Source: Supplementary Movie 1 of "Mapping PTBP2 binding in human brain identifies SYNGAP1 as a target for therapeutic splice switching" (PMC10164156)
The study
The authors study how the RNA-binding protein PTBP2 controls alternative splicing in human brain tissue and in human neurons made from induced pluripotent stem cells (iPSC-neurons), with an interest in genes linked to neurodevelopmental disorders.

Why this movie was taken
It is part of the basic characterisation of the cultured neurons, which were differentiated towards a cortical excitatory type; experiments were generally done at about day 40-50 of differentiation. The line is probably the control line CHOP-WT10, but this is not stated for the movie. Cells are loaded with the calcium dye Fluo-4 AM (brighter when calcium rises), shown in false colour, apparently from black and purple (dim) to yellow-white (bright). Single panel, confocal with Airyscan processing, 63x oil objective. Cells are filmed at rest and with electrical field stimulation: 20 Hz trains lasting 10 s, with 20 s of rest between trains. The times of the trains are not marked in the frames shown. The printed clock runs from 0 to 157 s over 240 frames (about 0.66 s per frame). The length of the scale bar is not given.

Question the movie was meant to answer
What does the calcium signal in these neurons do at rest and during electrical stimulation, and in which parts of the cells?

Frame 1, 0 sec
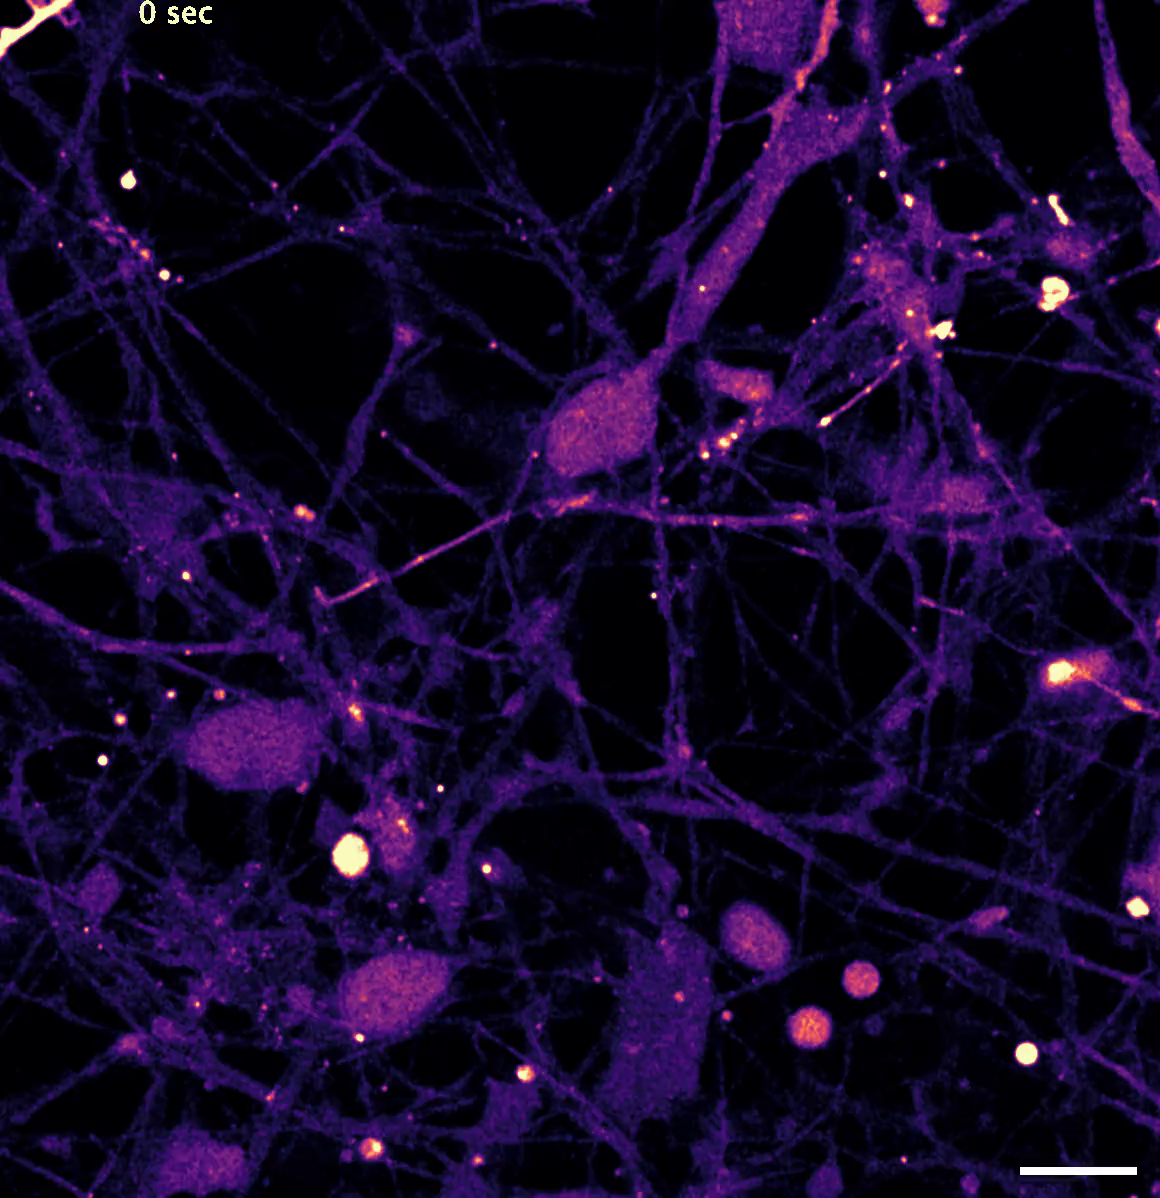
These human neurons form a network of plump cell bodies, thick tapering dendrites and a dense mesh of thin neurites, many probably axons, that cross and may contact one another. Neurons generally hold cytosolic calcium near 100 nM by pumping it out or into the endoplasmic reticulum. A spike opens voltage-gated calcium channels, and calcium rushes in for as long as the membrane is depolarised. Excitatory synapses can add calcium through NMDA receptors. Field stimulation should trigger spikes directly, and at 20 Hz calcium should enter faster than it is cleared, so the signal would build up during each train. The experiment therefore asks whether these cells are excitable, where calcium enters and how well they restore rest.

Most of the network now looks quiet: Fluo-4 is low and fairly even through the cell bodies and their processes. Somewhat brighter somata need not be more active, since thickness and dye loading also raise the signal, and one frame cannot exclude slow spontaneous activity. A few neurites and one small cell with its process are clearly brighter, through either higher calcium or more dye. The compact, saturated round bodies are probably dying cells or debris with calcium overload or trapped dye, so they are poor guides to firing.

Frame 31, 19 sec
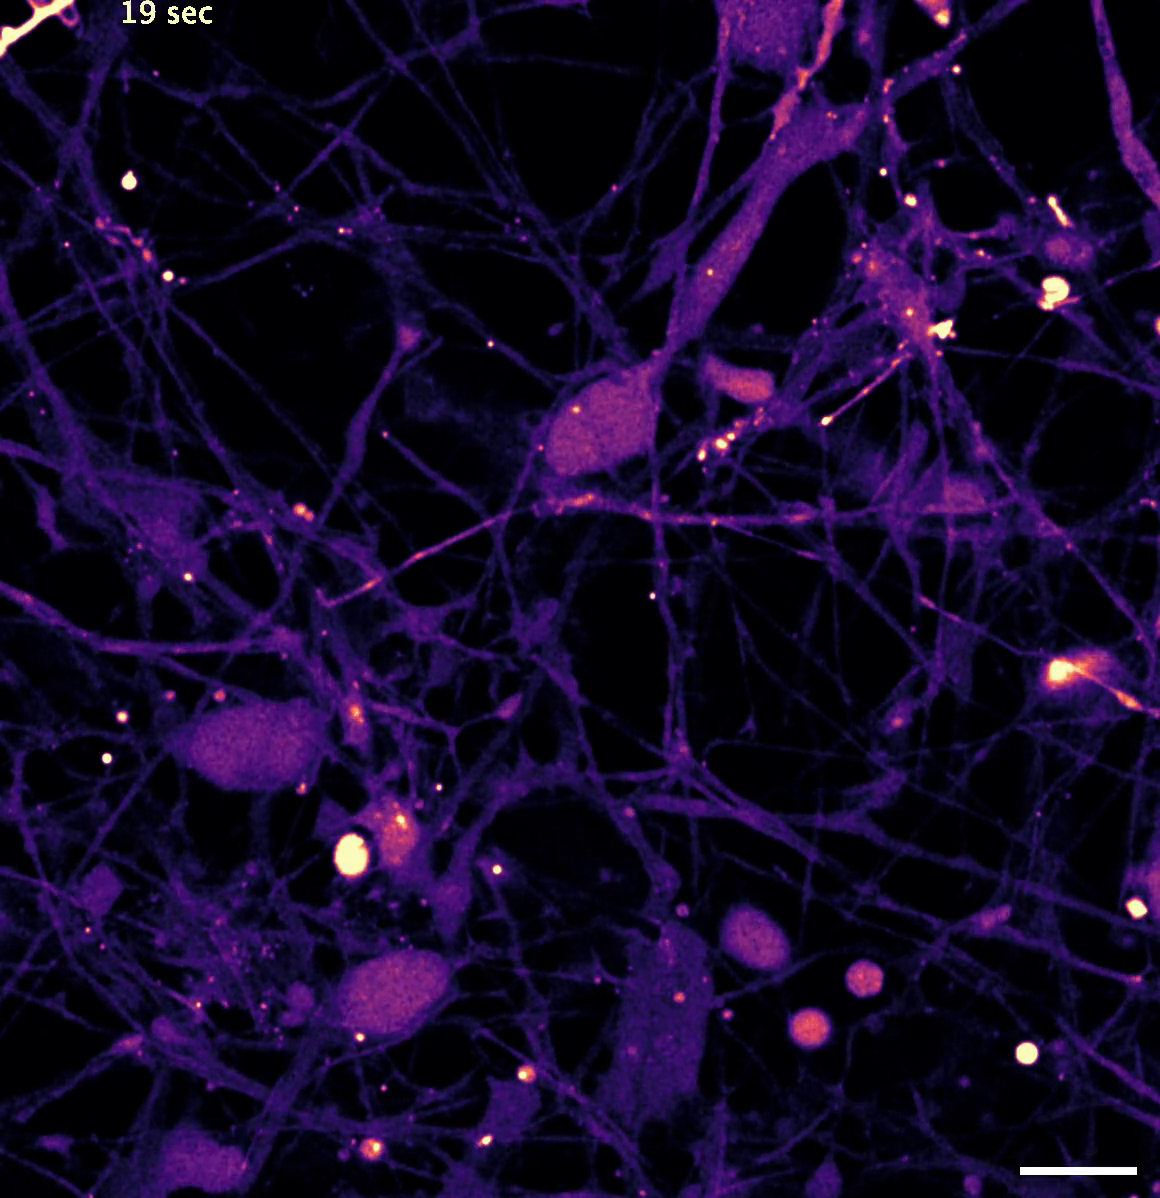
The network stays at rest over these 19 seconds: calcium entry and removal remain balanced in the large somata, their thick dendrites and most of the neurite mesh, where Fluo-4 shows no clear rise and no wave or synchronous flash. A 10 s train at 20 Hz should have left a lasting signal, so probably no train has been delivered yet, and this serves as the resting baseline. Sparse single spikes could still have gone unseen, because they admit little calcium and their signal can fade within a second or so.

The bright small cell and the brighter neurites hold their level, which fits steady high calcium or extra dye better than bursts of firing. The small cell beside the saturated round body brightens slightly and gradually, perhaps a slow calcium rise, though a slight focus shift could do the same. Some bright puncta change position, including one in the large dendrite; these may be dye-filled organelles being carried along, rather than local calcium release.

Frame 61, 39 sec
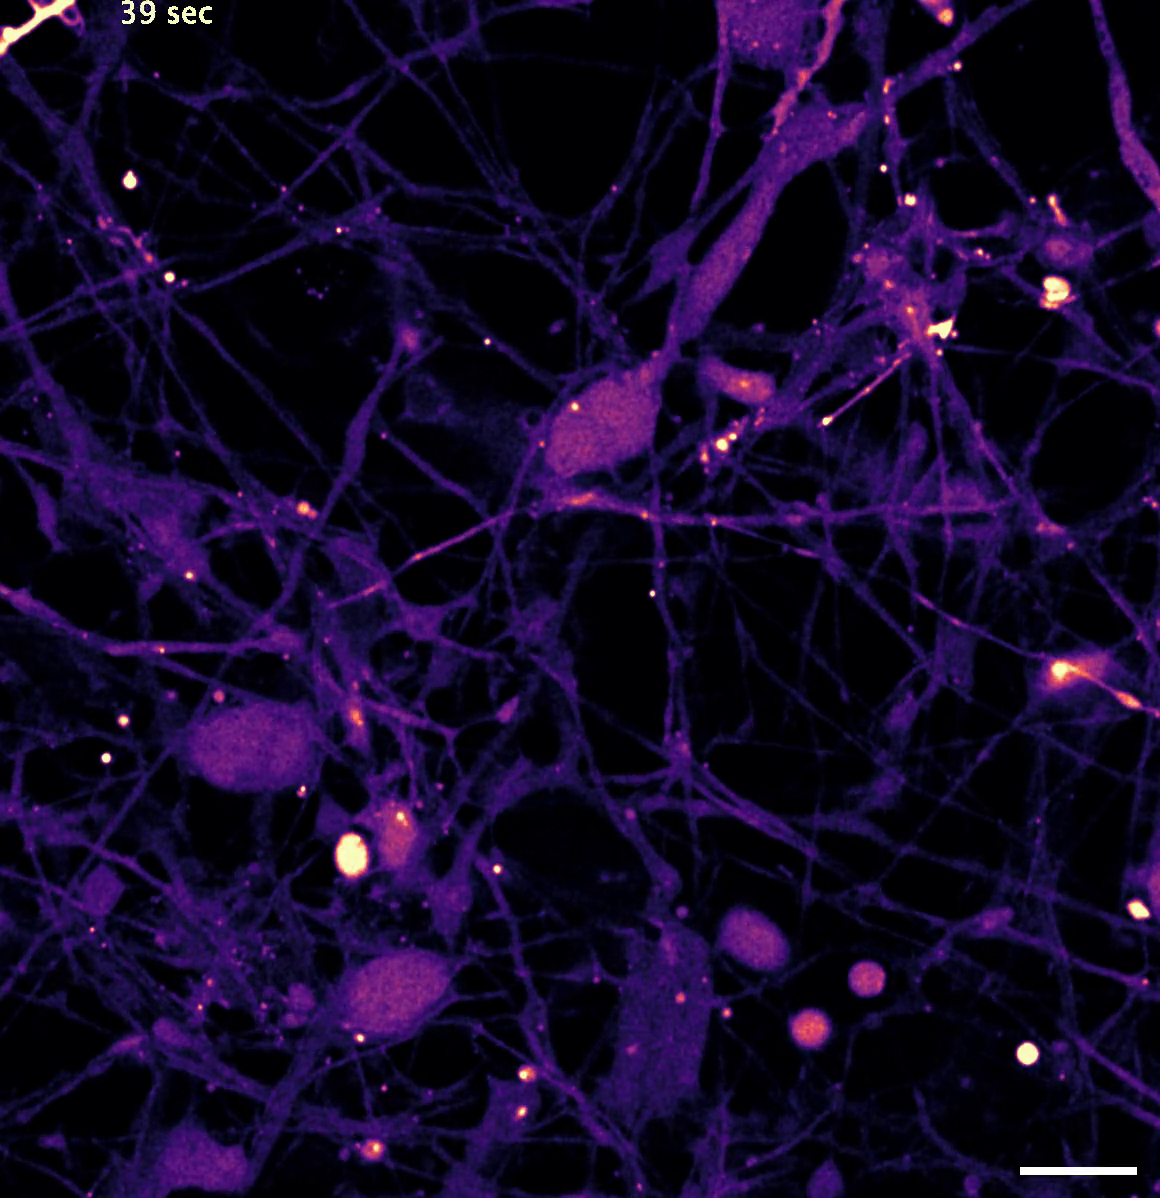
The network stays at rest for almost all of these 20 seconds: the large somata, thick dendrites and fine neurites show no shared Fluo-4 rise until the last second, so calcium clearance still matches entry. In that last second many neurites gain about 3% together, too little to interpret alone. Trains repeating every 30 s should have produced at least one response by now, so stimulation had probably not begun before this, although unresponsive cells cannot yet be excluded.

The small cell beside the saturated body dims slightly, which weakens my earlier suggestion of a slow calcium rise. Other somata sharpen or fade without any common direction, which suggests a small focus drift.

Organelle traffic continues in this quiet network. One punctum leaves the large dendrite, another appears in a thick neurite, and an elongated one near a lower soma shifts by about a third of a large soma's length. These are probably dye-filled lysosomes or mitochondria, perhaps hauled along microtubules by motors. Such transport needs ATP but not firing, so its presence fits living, silent neurons.

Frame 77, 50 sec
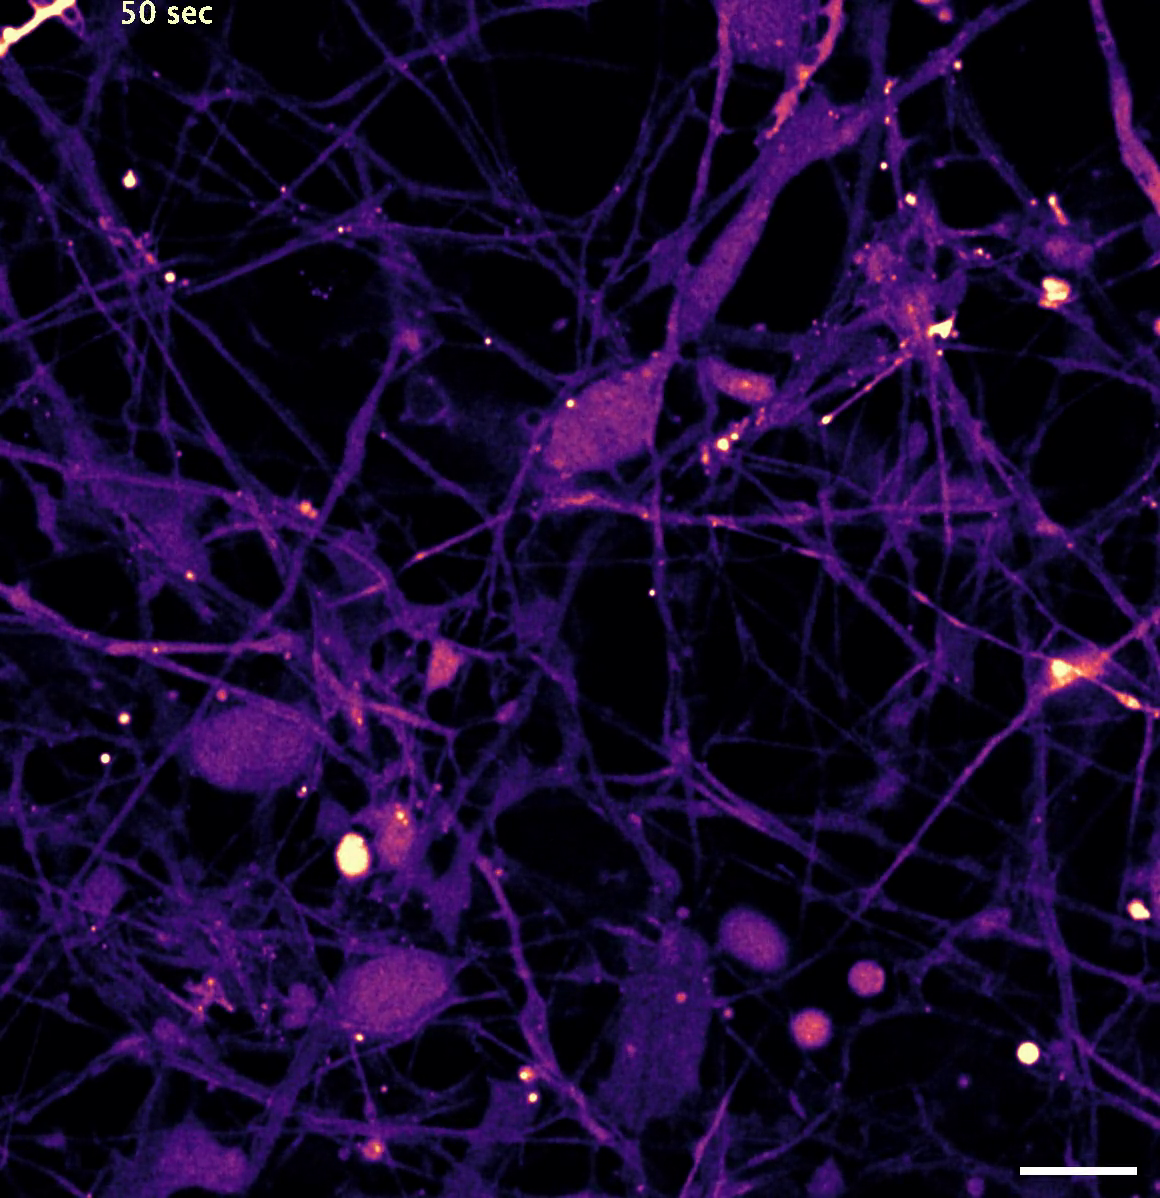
Many neurites begin a weak shared calcium rise, while the large somata stay at rest. From about 39 s Fluo-4 climbs together in the long process of the bright small cell, the thick lower neurite, a small angular body in the lower-left mesh and a short process at the lower edge, and by 50 s the responding neurites are roughly 40% brighter on the display. Other parts of the network do not brighten. A slow focus drift has been sharpening the faint ring-shaped body since the start, without a jump at 39 s, so it does not easily explain this sudden onset. The neurites are probably admitting calcium through repeated spikes, perhaps from a first train that excites them weakly; a spontaneous network burst is the alternative.

Something more local follows. A small triangular body, perhaps a tiny cell or a swollen neurite junction, emerges from near darkness from about 47 s and within some 3 s becomes brighter than the large somata. Starting about 8 s after the shared rise, it is not simply part of it; spontaneous firing or local store release could explain it. A later fade of that body without loss of its neighbours would favour its own calcium transient.

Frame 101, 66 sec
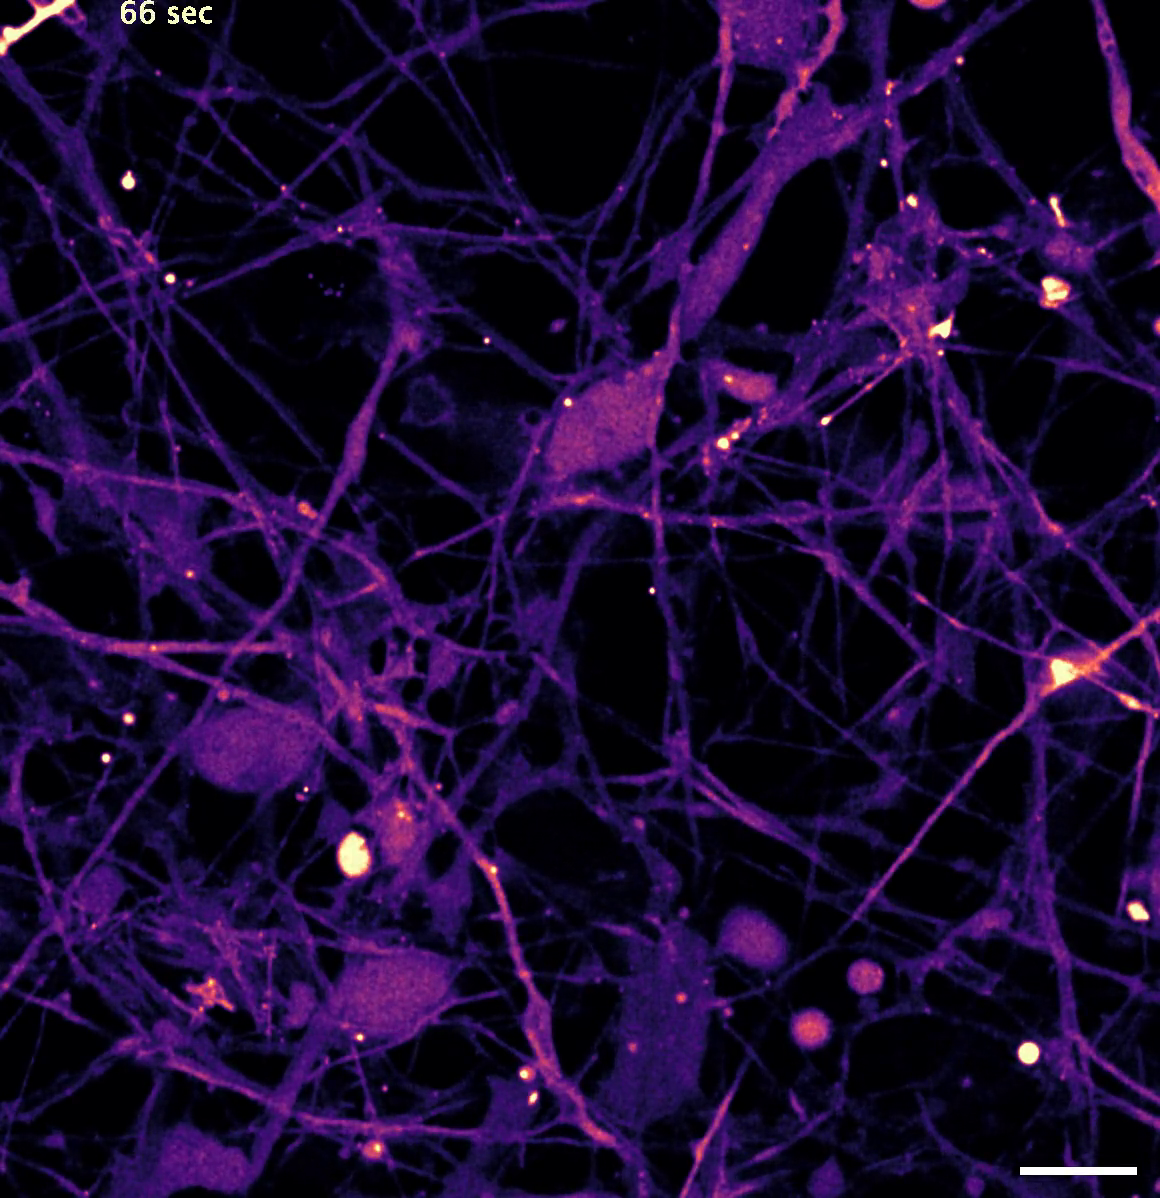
The neurites begin a much stronger shared response, very probably to a train. The weak rise crested near 52 s and partly declined; then, from about 63 s, Fluo-4 climbs within roughly 3 s in many separate processes: the long process of the bright small cell, a thick neurite in the lower network, and thin neurites and a branched cluster among the lower-left somata. Most had joined the weak rise too, and the two onsets lie about 24 s apart, so the weak rise was probably a first train that recruited few spikes. The large somata and the round saturated bodies barely change, so a uniform shift in dye signal is unlikely. Spikes driven by the field would open calcium channels along these processes, where a high surface-to-volume ratio makes calcium climb quickly; in large somata the same influx is diluted and lags. Some neurites hardly respond, perhaps because they are not firing or carry fewer channels.

The triangular body had lost about half its rise by 60 s, while neighbouring neurites changed little in comparison, which favours a local calcium transient over a focus shift. Slow clearance by pumps would explain its gradual decline.

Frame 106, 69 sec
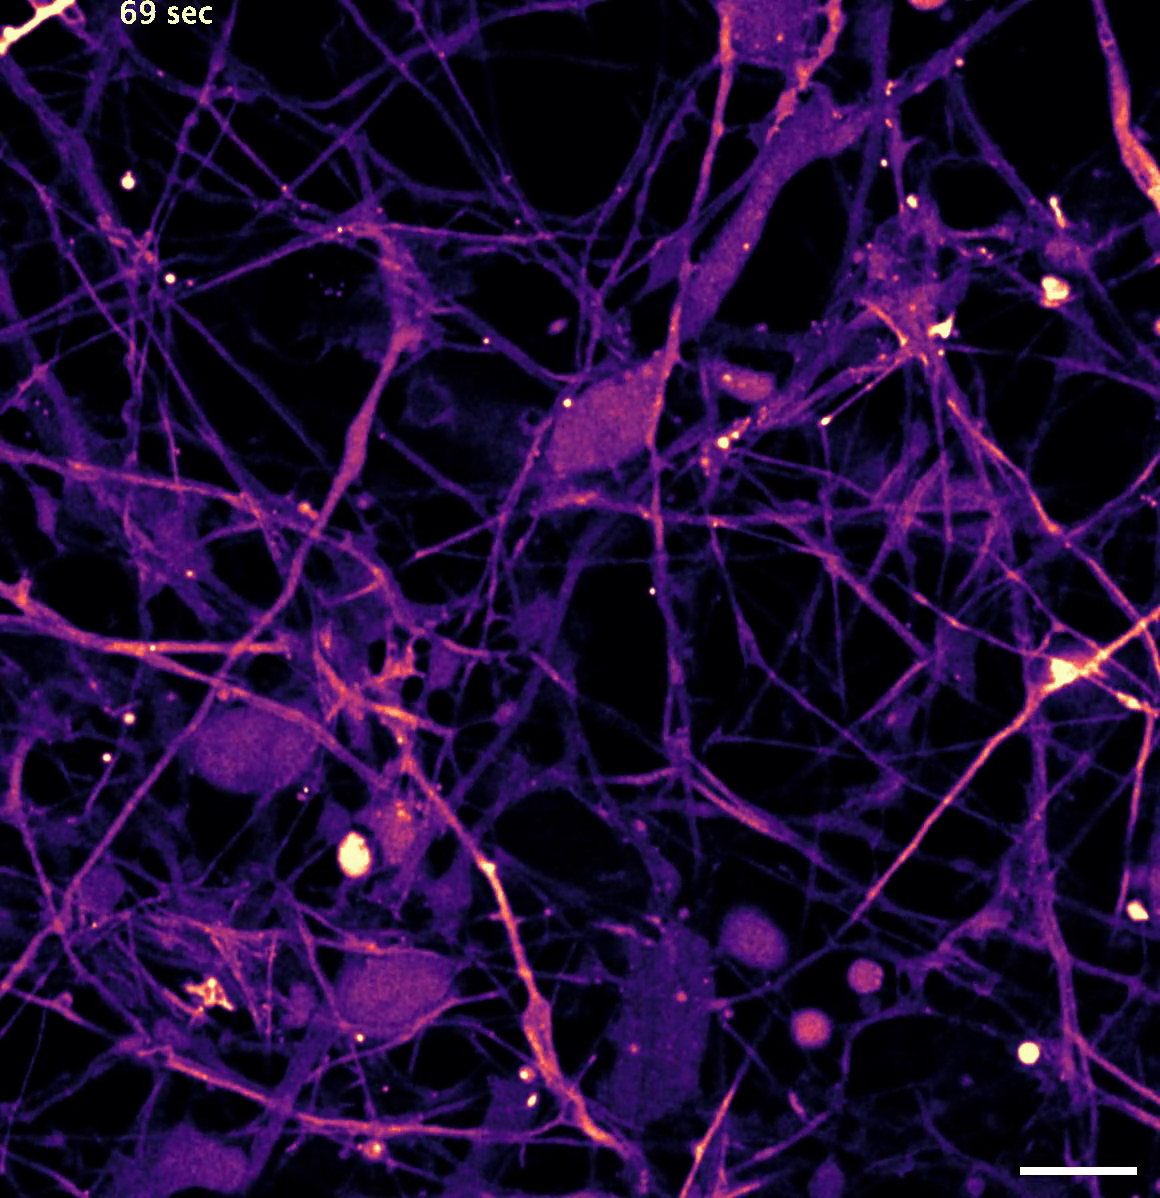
The responding neurites keep accumulating calcium, and more join them. Over these 3 s Fluo-4 climbs steadily, without an abrupt jump, in the thick lower neurite, the long process of the bright small cell and the branched cluster near the lower-left somata. A process descending from the upper-right cluster now brightens too. This suits a 20 Hz train: each spike probably admits calcium before pumps, exchangers and stores have cleared the last dose, so the load builds. Other thin neurites sharpen only modestly, and a small focus shift may add to that.

The large somata remain flat about 6 s into the response, as do the round bodies. That weakens my explanation that somata simply lag through dilution, especially since a swelling along the thick neurite also brightens. More likely, many responding processes are axons from other cells that the field excites directly, while these somata fire little or admit little calcium. If this is a train, the rise should stop near 73 s.

